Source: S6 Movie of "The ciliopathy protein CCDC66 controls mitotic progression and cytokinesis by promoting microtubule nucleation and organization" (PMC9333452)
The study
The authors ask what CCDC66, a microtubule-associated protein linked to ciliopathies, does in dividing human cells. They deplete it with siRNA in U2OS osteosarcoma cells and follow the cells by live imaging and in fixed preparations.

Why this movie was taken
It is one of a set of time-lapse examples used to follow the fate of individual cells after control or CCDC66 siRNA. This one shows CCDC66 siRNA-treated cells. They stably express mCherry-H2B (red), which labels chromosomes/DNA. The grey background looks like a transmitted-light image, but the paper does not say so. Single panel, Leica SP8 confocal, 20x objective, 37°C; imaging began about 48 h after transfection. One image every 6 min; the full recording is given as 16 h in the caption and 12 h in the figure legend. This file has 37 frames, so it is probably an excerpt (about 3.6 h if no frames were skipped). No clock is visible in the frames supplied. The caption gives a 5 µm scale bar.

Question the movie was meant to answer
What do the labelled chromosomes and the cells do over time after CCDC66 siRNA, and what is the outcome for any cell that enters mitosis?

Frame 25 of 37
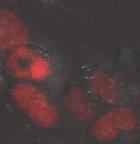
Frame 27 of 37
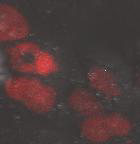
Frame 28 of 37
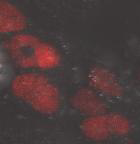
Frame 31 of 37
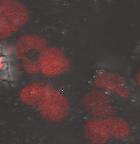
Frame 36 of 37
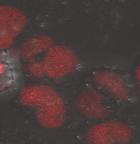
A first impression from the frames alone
A nucleus with a lasting hole forms during exit from a disordered mitosis. The dark, chromatin-free centre is first clear in frame 24, while the adjoining clump is still condensed, and it persists through swelling and movement to frame 37. It is far darker than any spot in the neighbouring nuclei, so an ordinary nucleolus is a poor explanation. A guess is that chromosomes closed around a spindle pole or aster and the envelope re-formed on both faces, leaving a channel. Toroidal nuclei are known in other cells after missegregation; the background does not mention them for CCDC66 loss. If frequent, the shape would be a lasting record of spindle-pole behaviour readable in fixed interphase cells.

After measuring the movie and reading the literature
Disordered division leaves one ring-shaped nucleus
After a long, disordered division, one filmed cell rebuilt its DNA as two touching nuclei, one of them ring-like with a dark centre that lasted at least 78 minutes; the paper's own figure shows this cell without comment, and ring nuclei are already known in this cell line.

What cannot be tested comes first. These files carry only a chromatin label in one flat image, so I could not ask whether the hole passes through the nucleus, is lined by envelope, or held a spindle pole, nor whether CCDC66 loss makes such nuclei commoner.

What is seen is one nucleus in one cell. Chromosomes line up briefly, scatter for about twelve frames, and draw into one bright mass in frames 18-22. In frame 24 a ring-like nucleus lies beside a still-bright oval. Its centre sits at background (-4.7 to 11 against 4.0) inside a median rim of about 50-80, in 14 of 14 frames to the end. Compression, repeats and saturation do not explain it.

Several measurements limit this. The rim has a weak side (as low as 21 in frame 28), so touching lobes remain possible. The hole shrinks from 97 to 63 px over frames 35-37 and may be closing. Saturated pixels in frames 18-22 could hide an earlier hole or two overlapping daughters. My hole detector also fires on gaps between cells and chromosomes in every other movie opened, control included, though never as lastingly.

Counts are tiny. Of two filmed disordered exits that ended in interphase nuclei, one made a ring (S6) and one did not (S8); of two normal exits, neither did. S5 has one neighbour with a deep hole in frames 1-2, formed before filming, which opens into lobes. Normal daughters pass through a C shape and fill within a frame or two, so this may be that cup failing, or being slow, to close.

I favour a ring-like nucleus made at mitotic exit (75%; closed torus about 50%). The first reader's shape is right; the pole mechanism is an untested guess.

The paper prints the cell: the 156 min still of the premature mitotic exit column of Fig 3A shows the hole. Legend, text searches, S3 Fig and two reviewer responses say nothing about it. Other figures and s019 were not opened.

Toroidal nuclei are established in U2OS as a sign of chromosomal instability, with lysosomal failure as one reported cause. Chromosome sets bent around abnormal poles and lobed nuclei after centrosome weakening are neighbours. What is left is a filmed example of ring formation after one disordered mitosis in a CCDC66 siRNA cell: a known kind, n = 1.

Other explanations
1. Ordinary telophase/early G1 cup seen pole-on that is slow to close (about 10%). For: a control S3 daughter is C-shaped at frame 10 and filled by frame 12; one normal sister in S6 is C-shaped at frame 19 and filled at frame 20; the hole here shrinks in frames 35-37. Against: it lasts at least 13 intervals.
2. Large nucleolus (about 4%). For: dark spots do occur in interphase nuclei of this line, e.g. the bright nucleus and the large upper nucleus in S4, where the detector gives 0.55, 14 px at frame 8 in that area. Against: 52-107 px and 0.79-1.30 here, already there as the nucleus re-forms.
3. Vacuole or organelle inside or pressing on the nucleus (about 10%). The grey image shows no refractile body, weak evidence at 140 x 144 px.
4. Lobes or micronuclei touching in a circle (counted inside the lead, about 25%). For: uneven rim; the S5 ring opens to lobes. Not excluded.
5. Artefact, compression or splice (under 1%): checks.
A missed anaphase with two overlapping daughters, rather than exit without segregation, is also open: saturation in frames 18-22, a notched mass in frames 18-19, and ring/oval totals within 0.67-1.01. It would change the story of origin, not the hole.

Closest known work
Nearest, opened: PMC10822581 (QATS). Toroidal nuclei in fixed U2OS and HeLa, doughnut shape with a void holding cytosolic components, named a biomarker of chromosomal instability; the tool called 209 in 100 images, 194 verified. Same cell line and shape; differs in being fixed and not about CCDC66. It credits Almacellas et al. 2021 (PMC8032240, not opened; so whether that paper filmed ring formation is unknown to me). Left as new: only one filmed example of a ring arising straight after a disordered mitosis in a CCDC66 siRNA cell.
PMC8414588 (passages read): lysosomal dysfunction may lead to toroidal nuclei; different cause.
PMC12669695 (passages read): Aurora A inhibition makes segregated chromosome sets bend around NuMA-rich poles, also in U2OS; nearest to the pole idea, but bent nuclei, not a closed ring, in the passages read.
PMC4350100 (passages read): YB-1 loss weakens centrosome maturation and gives about 20% lobulated nuclei; lobes, not rings.
PMC6744468 (abstract only): autophagy of centriolar satellites and accurate mitosis; no ring in the abstract opening.
A search for CCDC66 with toroidal or donut nuclei returned no relevant paper. Recalled only, not retrieved by a check: donut nuclei after farnesylation inhibitors.

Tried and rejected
Watershed split of ring and oval: joined the background in frames 24, 25 and 27 and cut the ring in others; replaced by a hand-placed line. Hole detector across the other five movies: it fires in all of them, including the control (S3 frames 3-5, 23-63 px, depth 0.54-0.76, a dividing cell), S4 (5 single-frame hits up to 1.53), S7, S8 (1 hit) and often in S5 (up to 247 px, touching cells). No hit there persists like the one in S6 (longest control run 3 frames), but the detector alone is not specific, so the S5 ring was judged by eye. Signal totals as a test of equal daughters: too uncertain (0.67-1.01). Absence of anaphase: not provable at 6 min with saturation in frames 18-22.

